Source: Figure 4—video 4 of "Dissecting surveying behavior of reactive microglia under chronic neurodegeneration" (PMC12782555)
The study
The authors film acute cerebral cortex slices from prion-infected and non-infected adult mice, to learn how microglia and other myeloid cells behave around neurons during chronic neurodegeneration.

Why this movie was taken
It is one of a set of recordings used to describe the behaviour of individual myeloid cells in infected tissue. The slice is from a Cx3cr1/EGFP mouse (EGFP replaces part of Cx3cr1, so the receptor is not functional) infected with the SSLOW prion strain, at the advanced disease stage (162–169 days after intraperitoneal inoculation). No drug treatment is mentioned. Green is EGFP, expressed in myeloid cells, including microglia; blue is Hoechst, a DNA stain, which the authors use to show neuronal nuclei. Single panel, 10x objective; the methods describe z-stacks of 10 planes about 2 µm apart. One frame every 5 min for 3 h; the file repeats frames (about 36 distinct of 120). Scale bar 20 µm; no clock is printed.

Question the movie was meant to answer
What do the EGFP-positive cells' bodies and processes do over 3 h, and how do they relate to nearby nuclei?

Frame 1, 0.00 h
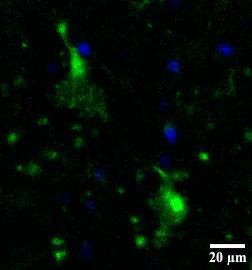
Two EGFP-positive myeloid cells, most likely reactive microglia, lie among sparse Hoechst-stained nuclei in prion-infected cortex. In healthy cortex, microglia usually keep the soma in place and survey by extending and retracting fine, branched processes, driven by actin remodelling. THIK-1 potassium channels sustain this resting survey, whereas P2Y12 purine signalling mainly steers processes to damage (PMC5783715). In chronic prion disease, they typically become larger and less branched, and many partially wrap neuronal cell bodies, with few going on to full engulfment (PMC11601909). This recording asks whether such cells still survey with their processes, move their whole bodies, or stay with particular nuclei. EGFP fills the cytoplasm, so it reports cell shape rather than activation or phagocytosis.

Both cells already look reactive, with few thick extensions instead of a fine arbor. One has an elongated body that abuts a nucleus, a thin stalk ending in a bulb, and, at the opposite end, a broad, faint skirt about 30 µm across, probably a thin lamella. The other is rounder, with a bright core in a dimmer cytoplasmic spread; its short processes reach toward a faint nucleus. Overlap in a shallow stack cannot prove contact or engulfment. The scattered EGFP spots could be processes crossing the plane, parts of deeper cells, or debris. One frame cannot show which parts are moving.

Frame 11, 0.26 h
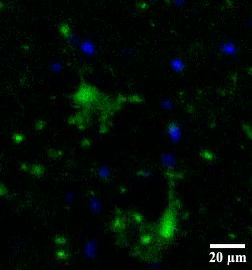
Both EGFP-positive cells are migrating: their somata advance about 15 µm through tissue whose Hoechst-stained nuclei keep their arrangement, averaging roughly 1 µm/min. Each cell extends its front before its soma follows. In the upper cell the skirt behaves as a leading lamella; the soma moves into it, and the front then splits into lobes and sends out a side process. The rounder cell first spreads a sheet around nearby EGFP spots while its soma barely moves, then the soma stretches and moves most of the distance in the last step.

This sequence suggests actin-driven protrusion and adhesion at the front, followed by actomyosin pulling the soma forward, though neither is labelled. The rears lag: the upper cell's bulb stays in place as its stalk thins from view, so it is either tethered by an undetectable thread or shed. The lower cell draws out a tail toward the faint nucleus. The nucleus beside the upper cell stayed behind, so it belongs to another cell, and that association was brief.

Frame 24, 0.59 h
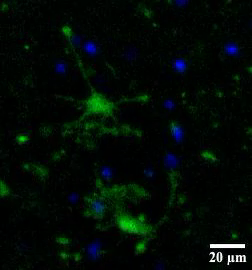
The two myeloid cells now diverge: the lower one keeps migrating, while the upper one slows and becomes branched. The lower cell's soma travels about 23 µm in roughly 20 min, curving toward a lamella that has already spread to a Hoechst-stained nucleus. By the end, that sheet overlaps and flanks the nucleus and sends a broad lobe the other way, while the soma elongates toward it. Protrusions therefore seem to explore before the soma commits, consistent with actin-driven spreading followed by contractile pulling. The sheet could be inspecting that neighbouring cell, but the projection cannot establish wrapping or uptake. The bent, thinning tail still ends beside the faint nucleus it left, probably adhering there.

The upper cell's soma advances only about 8 µm. Its lamella perforates and splits into several slender processes, suggesting a shift from crawling to surveying. Its stalk again visibly reaches the bulb, so the bulb was tethered, not shed.

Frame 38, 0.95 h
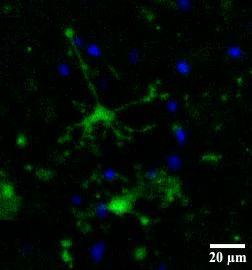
The lower myeloid cell repolarises and turns back toward tissue it had recently left, showing that its migration is exploratory rather than directed at one target. Its old tail first fades from beside the nucleus and is probably detached and withdrawn, so that adhesion was temporary. Its sheet then fans out in several directions before the lobes around the inspected nucleus thin and a broad lamella dominates on the opposite side, reaching the faint small nucleus and the region where the tail had ended. The soma moves about 14 µm, abuts the inspected nucleus, then elongates toward the new front. Competing actin-rich protrusions probably settle on one winner; lasting engulfment of that nucleus looks unlikely.

The upper cell continues its shift to branched surveying: its lamella resolves into slender processes, and its side process lengthens and forks near a nucleus. Its soma advances only about 5 µm while the bulb stays anchored. At the left margin, a third EGFP-positive cell brings a bright body and broad lamella into view, so motility is not confined to these two cells.

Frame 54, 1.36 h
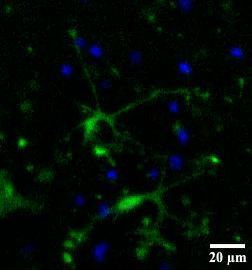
The lower myeloid cell stalls and changes from crawling to branched probing, as the upper one did earlier. Its soma pulls off the inspected nucleus and narrows into a spindle as it advances about 11 µm, then slips back about 6 µm, for a net gain of only about 5 µm. The broad lamella did not become a single winning front, as I had guessed. It collapses into a forked trunk: one arm flanks a nucleus and then thins, another reaches a bright EGFP spot, and a third ends in ragged lobes. The lobes left behind narrow into a rear process that runs past the inspected nucleus to other EGFP spots, so EGFP stays beside that nucleus after the soma has pulled away. Opposing adhesions probably put the soma in a tug-of-war.

The upper cell's side process grows about 20 µm, at nearly 1 µm/min, and passes the nucleus it had approached. Its soma thins into an arch as cytoplasm shifts into one arm, while the anchored bulb dims, perhaps draining or leaving focus. A bright EGFP body appears beneath it, either a swollen process tip or another cell rising into the stack. The third cell pushes a pointed protrusion inward.

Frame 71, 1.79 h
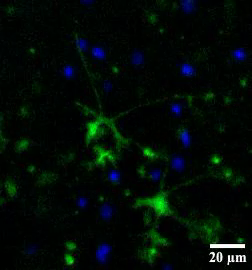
The lower myeloid cell breaks its stall and leaves the nucleus it had been inspecting. Its soma barely moves until the rear process beside that nucleus withdraws, then jumps about 13 µm in roughly 5 min into the branch junction, leaving a blunt rear stub. This order supports the tug-of-war idea: rear adhesion probably failed and stored contractile tension pulled the soma forward. The encounter was not fleeting: the cell's sheet, soma and then rear process had lain beside this nucleus for about 1.3 h. Two EGFP spots stay behind, so they were not carried along with the tail. Ahead, one front lobe spreads and then breaks up as another fans into a lamella.

The upper cell keeps its soma in place while redistributing its processes. Its arms and the bright body beneath form a nearly closed ring, then reopen, favouring that body being a process ending of this cell. The ring surrounds a Hoechst-dark space, perhaps a neuron with its nucleus out of plane, but envelopment is unproven. A faint arm beyond the ring converges with an arm of the lower cell beside one nucleus, so both cells probe the same place, though contact between them is unresolved. Bright swellings then appear along the upper cell's arm, possibly from shifting cytoplasm. Its long side process thins and its bulb fades. The third cell retracts its protrusion and largely leaves view.

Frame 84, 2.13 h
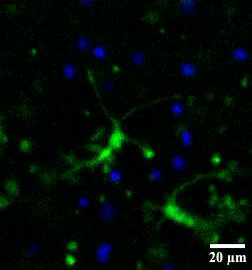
The upper myeloid cell starts migrating again, so its stationary surveying was only a pause. Its soma travels through its own arch: over the apex, then down the opposite arm, ending about 14 µm away beside the bright body. Body and soma are now continuous, strengthening the view that it was a process ending. That ending had already spread outward and now leads, suggesting that the cell pulls its soma along an established process toward adhesions made beforehand. The abandoned limb withdraws and the ring is lost, so any enclosure was brief. After the soma has moved, the long-anchored stalk shortens by about 20 µm in roughly 5 min, probably because its adhesion failed under tension.

The lower cell now commits to one front. Its competing arms and lobes withdraw or fade, while its soma stretches into a spindle and advances about 10 µm toward the broad lamella. A second arm thickens and curves forward, perhaps preserving an alternative route.

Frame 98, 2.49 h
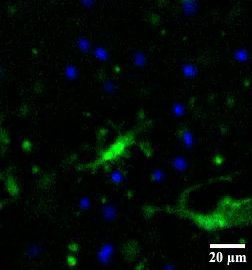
The lower myeloid cell carries through its commitment to one front. Its scattered front lobes first coalesce into a broad, continuous sheet while the soma moves little; then the soma travels about 16 µm into it, nearly half of that in one 5-min step. The sheet runs out of the field, so its full reach is unknown. The rear stretches into a thin tail ending in a patch that stays put, probably a persisting adhesion. The curved second arm thins as its base is drawn along behind the soma, so it now looks more like a trailing branch than an alternative route.

The upper cell first finishes its advance: its soma moves about another 7 µm and merges with the bright body, coming to lie about 14 µm, centre to centre, from a Hoechst-stained nucleus. There it stops and changes shape. It withdraws its two long rear processes in successive steps, each losing roughly 20–25 µm in about 5 min, then its leading process, and rounds up with short, blunt extensions. Contraction probably outpaced adhesion. A broad lamella then spreads from the opposite side and the soma becomes a spindle pointing into it, while a thinner process regrows at the former front. Its bright side swelling fades and spreads late, perhaps losing its cytoplasm. None of the nearby nuclei has been carried along, and EGFP borders only a small part of the nearest one, so this is proximity rather than visible wrapping.

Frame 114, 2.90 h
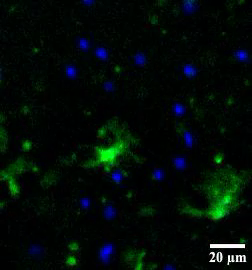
The lower myeloid cell abandons the front I called a commitment and repolarises again, turning roughly 90°. Its curved side arm first bends until it appears to meet the main sheet, enclosing a Hoechst-dark space, then shortens to a stub, so that enclosure lasted only minutes. The sheet next withdraws on its old leading side, back from the edge of the field, while a new lamella spreads about 15 µm toward a stationary EGFP spot, about half of that in one 5-min step. The soma follows by only about 6 µm. The tail shortens away from its dimming end patch, leaving that patch isolated, so adhesion there was probably lost or the link is undetectably thin. Actin-rich protrusion has probably shifted to a new edge as contraction cleared the old one.

The upper cell does not enter its lamella: its soma shifts back by only about 5 µm while thin processes extend, loop and retract, then a ragged sheet re-forms. It stays about 14 µm from its nearest Hoechst-stained nucleus throughout, with only fine extensions reaching toward it. It is therefore probing from a parked position rather than passing by, although nothing shows wrapping. The third cell sends a broad lobe inward, and another EGFP-positive structure enters below. Nearby nuclei keep their positions.

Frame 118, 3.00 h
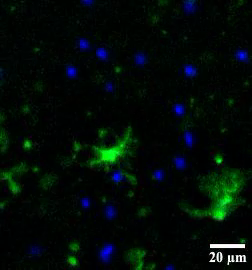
The upper myeloid cell switches from sheet-like spreading back to branched probing within a single 5-min step, while its soma stays put. Its ragged sheet collapses into one tapered process about 13 µm long, the gap beside the sheet opens, and an EGFP spot at the former rim stays behind. Thin extensions now reach an EGFP spot on the opposite side and flank the nearest Hoechst-stained nucleus, although the link between that second arm and the soma is faint. Probably actin-driven spreading failed in most of the sheet and persisted along one strip; part of the sheet could also have left the shallow stack.

The lower cell keeps its new polarity but stalls: its sheet changes outline without reaching the EGFP spot ahead, its soma barely shifts, and its side arm persists. The third cell's lobe narrows into a slender branch, while the structure below spreads.

Over 3 h, these cells alternated crawling, pausing and probing. The nuclei stayed in place. Two associations were long rather than passing: the lower cell lay beside one nucleus for about 1.3 h, and the upper soma has stayed near another for the last 45 min. Neither became a visible lasting envelopment, though brief or out-of-plane engulfment cannot be excluded.

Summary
These EGFP-positive myeloid cells, probably reactive microglia, survey infected cortex by moving their whole bodies as well as their processes. Broad lamellae or branches explore first. The soma then follows, often in jumps, while anchored rear processes stretch and let go. Actin-driven protrusion, adhesion and contraction probably drive this cycle, but none was labelled.

- 0–0.6 h: Both cells crawl. The lower reaches a nucleus, while the upper begins to branch.
- 0.6–1.4 h: The lower cell turns back, then stalls with a process still beside that nucleus. The upper extends a long side process.
- 1.4–2.1 h: The lower cell's rear withdraws and its soma jumps. The upper forms a near-ring, then passes its soma along its own arm.
- 2.1–3.0 h: The lower cell spreads a large sheet and crawls, then turns about 90°. The upper withdraws its long processes, parks near a nucleus, and alternates between sheet and branches.

The nuclei keep their arrangement throughout, despite slight tissue drift, so the cells move through the tissue. Some nuclei appear only because their Hoechst signal grows.

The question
The movie answers this well for the two main cells' bodies and processes: both somata relocate, and their shapes switch between broad sheets, spindles and branches (0.00, 0.59, 1.79, 2.49 and 3.00 h).

For nuclei the answer is partial. Encounters differ in length. The lower cell's EGFP lies beside one nucleus from about 0.44 to 1.72 h; in projection it borders nearly the whole rim at 0.5–0.6 h and mostly about half or less from 0.8 h, and is gone by 1.79 h. The upper soma stays about 14 µm from another nucleus from 2.23 h to the end, bordering only a minor part of it. Its near-ring enclosed no nucleus that later became visible. I saw no lasting envelopment or transport of nuclei, but a shallow projection with only nuclei labelled cannot show membrane contact or exclude engulfment.

In the authors' non-infected recording, somata mostly stay within a few µm over 3 h while fine processes move. Whole-body crawling is thus not simply an effect of slicing. It is not unique to prion disease either: some microglia in aged, uninfected mice also move, but stay mostly ramified (PMC13365027).

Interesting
1. The two cells search differently. Relative to the nuclei, the upper soma travels about 70 µm and ends roughly 50 µm from its start. The lower travels about 130 µm but ends only about 15–18 µm away. This could mean different cell states or local cues. The distances are fairly secure, the meaning is not. Track many cells in 3D with P2Y6 inhibition, which the authors used in other slices; P2Y12 protein is reduced in terminal prion disease, depending on region (PMC9563810).

2. A tail patch outlasts its link to the cell. The lower cell's tail ends in an EGFP patch at 2.49 h, which remains, dimmer and apparently isolated, at 3.00 h. It could be a shed fragment or an adhesion on an invisible thread. Confidence is low. Use a membrane reporter, deeper stacks and faster imaging, with myosin inhibition to test tension.

3. EGFP-positive somata show little Hoechst. Their own nuclei stay hard to see while many other nuclei brighten. In the non-infected recording most such somata do become clearly Hoechst-positive, mainly after 3 h. Slow dye loading is therefore the likeliest cause, with masking by bright EGFP or dye export as alternatives. If so, Hoechst-dark spaces need not be empty. Confidence is high for the appearance, moderate for the cause. Compare separate channels, longer loading and a nuclear reporter.

